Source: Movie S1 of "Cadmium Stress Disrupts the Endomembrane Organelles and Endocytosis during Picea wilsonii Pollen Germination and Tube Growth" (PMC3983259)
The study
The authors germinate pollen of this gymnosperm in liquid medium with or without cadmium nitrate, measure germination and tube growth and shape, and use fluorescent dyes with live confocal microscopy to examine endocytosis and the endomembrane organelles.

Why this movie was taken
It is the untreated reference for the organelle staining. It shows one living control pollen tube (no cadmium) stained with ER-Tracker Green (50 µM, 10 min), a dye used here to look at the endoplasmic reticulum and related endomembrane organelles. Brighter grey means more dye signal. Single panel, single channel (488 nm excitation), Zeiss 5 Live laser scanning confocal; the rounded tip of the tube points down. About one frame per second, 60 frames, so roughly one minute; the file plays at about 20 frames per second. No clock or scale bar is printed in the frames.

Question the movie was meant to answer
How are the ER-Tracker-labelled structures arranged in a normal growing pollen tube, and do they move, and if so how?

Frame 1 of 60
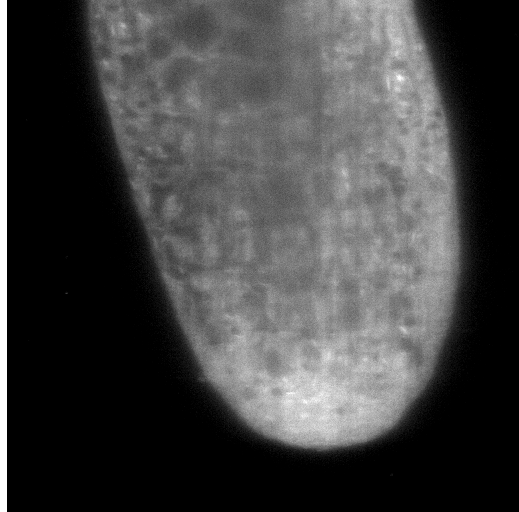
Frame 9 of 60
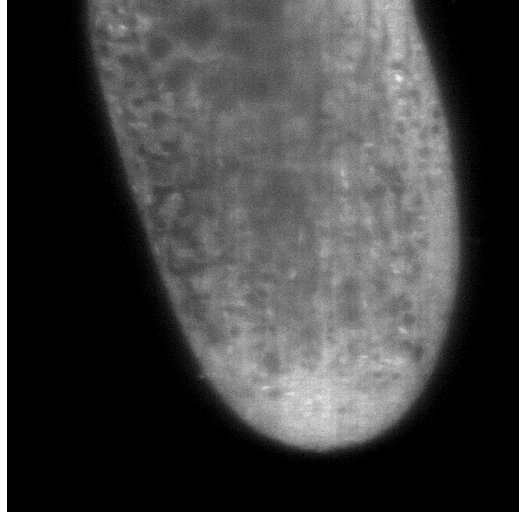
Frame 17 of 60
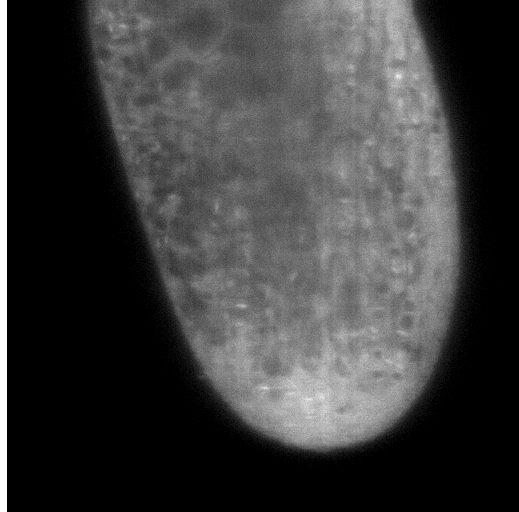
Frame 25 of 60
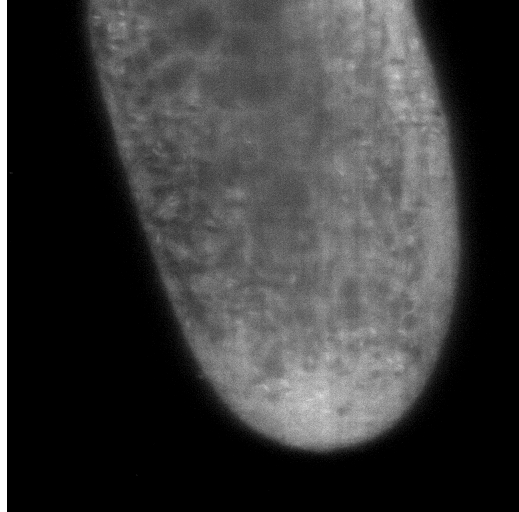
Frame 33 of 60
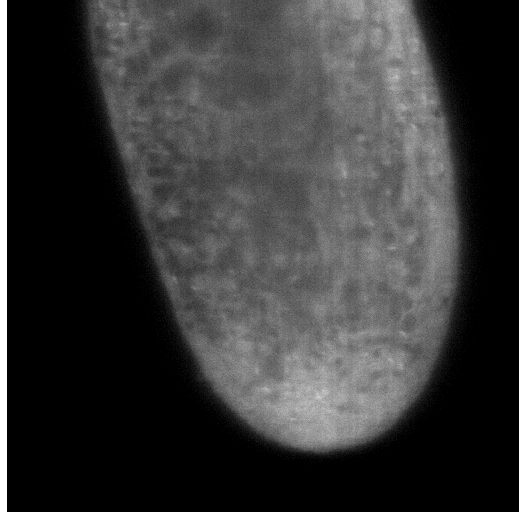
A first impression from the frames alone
One fixed membrane hot spot is occupied for about 50 s, before, during and after the strand it ends. Seen: the bright streak at the dome base in frames 1-16, the small patch there in frames 17-31 and the 'flank-side element' of frames 36-54 lie at almost the same site. The element dims, changes tilt from oblique to steeper, then brightens again. The notes treat these as separate events. Inference: this may be one anchored site, such as an ER-cortex or ER-organelle contact, from which the strand is organised, rather than a series of drifting membranes. ER in other plant cells is known to be pinned at persistent contact points while the membrane between them remodels.

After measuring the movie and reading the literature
A lasting bright membrane patch beside an organelle
In one untreated spruce pollen tube, one small spot beside a dark round body stays bright with membrane dye for 55 seconds, tilting, dimming and re-brightening before it fades, but it drifts with its surroundings and nothing shows that it organises the nearby membrane strand.

The limits come first. This is one site in one tube in one movie, with a single non-specific dye. Attachment, identity and cause cannot be tested here.

The first reader saw three events near the flank of this spruce pollen tube and suspected one occupied site. The occupancy is real. A bright elongated patch is present in all 55 of frames 1-55, about ten noise units above its surroundings even when dimmest, in frames 34-35, and within 3.3 pixels of its median place. Its tilt goes from about 45 degrees to 25, then to about 60 as it brightens again, and it fades over frames 55-57. Stage drift and detector pattern are far too small to produce it, and no whole-field focus jump accompanies the fade.

Whether it is one object throughout is less certain. The kymographs show an unbroken trace and nothing arriving. Yet the image of the site changes more between frames 32 and 34 than at the final fade. A turning object could do this, and so could a replacement; I put a single structure at 0.7.

It is also not unique. Five distinct sites in the tube stay bright for 40 frames or more, although most bright tracks last only seconds.

"Fixed" is too strong. The sideways path follows the surrounding cytoplasm (r = 0.89). Some correlation with the adjoining round dark body survives correction for regional motion (0.58 and 0.52), but its strength depends on how that body is tracked, and one filter shows none along the tube axis. The tilt follows the body's rim for 33 frames and then departs from it by 36 degrees. I therefore infer a piece of ER, or a Golgi-like body, lodged among organelles, perhaps attached to one. At about 42 pixels from the edge, an anchor to the side wall is unlikely.

The strand is not shown to be organised from here. It strengthens gradually from about frame 10 while the patch dims; their contrasts do not rise together; a darker gap separates them; and the strand outlives the patch.

The paper reports only active, fountain-like movement for this movie, and none of its five figures shows a persistent site. The nearest work I opened maps persistent ER elements in tobacco leaf cells over 80 seconds (PMC4033215). What remains new is one example deeper inside a conifer tube. A luminal ER marker with Golgi and mitochondrial markers, followed in depth, would decide between an attached ER sheet, a Golgi body and successive elements.

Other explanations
1. Passive lodging in a crowded, locally drifting flank. For: x path follows the region (0.89); four other sites last as long or nearly so; bright peaks lie nearer dark bodies than random points, 13.0 vs 17.3 px, though the filter helps produce this. Against: the neighbourhood is not unusually static (lag-15 correlation at the 42nd percentile); correlation with the body survives regional correction. 0.45.
2. Golgi-like body seen at changing tilt. For: elongated about 2:1; roughly 1-1.5 x 0.7 um if the tube has the paper's 39 um mean width (scale inferred), within the 0.3-1.5 um of the spherical structures the authors presume to be Golgi. Against: no marker. 0.3; overlaps the best explanation and rival 1.
3. Two or more elements in turn at one place. For: lowest patch correlations and dimmest contrast at frames 32-35, with a new tilt after them. Against: contrast never below 0.18; no arriving element. 0.25.
4. ER-plasma membrane anchor. For: long stay, small excursion. Against: about 42 px from the tube edge, roughly 5 um by the inferred scale; it drifts. A contact above or below the plane is not excluded. 0.1.
5. Drift, column pattern or compression artefact. Column pattern about 1.5 grey levels, while the spot turns and vanishes. 0.01. The final fade alone could be local departure from focus; nearby texture (ring SD 0.054-0.057) and whole-tube frame correlation (0.86-0.875) do not change then, so a whole-field focus jump is unlikely.

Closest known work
Nearest: PMC4033215 (opened, passages): persistency mapping of tobacco leaf ER; tubules, sheets and puncta that persist, counted above about 23 s in 80 s movies, with possible anchor sites. Same: small persistent ER elements within a remodelling network, same time scale. Differs: leaf cortex, luminal GFP marker. Left as new: only one example in a spruce pollen tube, several microns from the side wall, with tilt and brightness followed each second.
PMC5100027 (opened, passages): stable SYT1 spots on relatively stationary ER at plasma membrane contacts; differs: cortical, protein marker.
PMC8990311 (opened, passages): ER surrounds plastids, mitochondria and peroxisomes and reorganises as they move; differs: angiosperm epidermis, multicolour.
PMC5853478 (opened, passages): Golgi-ER tethering in leaf cells; bears on the Golgi rival.
PMC8309077 (opened, passages): conifer tube review, direct fountain movement; passages read name no persistent ER site.
PMC7322076 (not opened, abstract opening): capture and release of ER exit sites by Golgi stacks.

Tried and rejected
Gaussian fits of the dark body hit their bounds (x = 406.0) and were discarded. The body's track depends on the filter: three filters give three strengths of co-movement, one of them none in y. The 4 px linker in a check follows noise after frame 56, so its 60-frame life is not used, and the 3 px linker breaks at frame 37 as the peak jumps along the streak. The a check track of the lower dark body jumps at about frame 40; not used. Another dark body at 15 px also moves partly with the element (0.85; r 0.63, 0.49). 'The only occupied site' rejected: five qualify. Strand control rejected: contrast correlation -0.22, and 0.06 for changes.

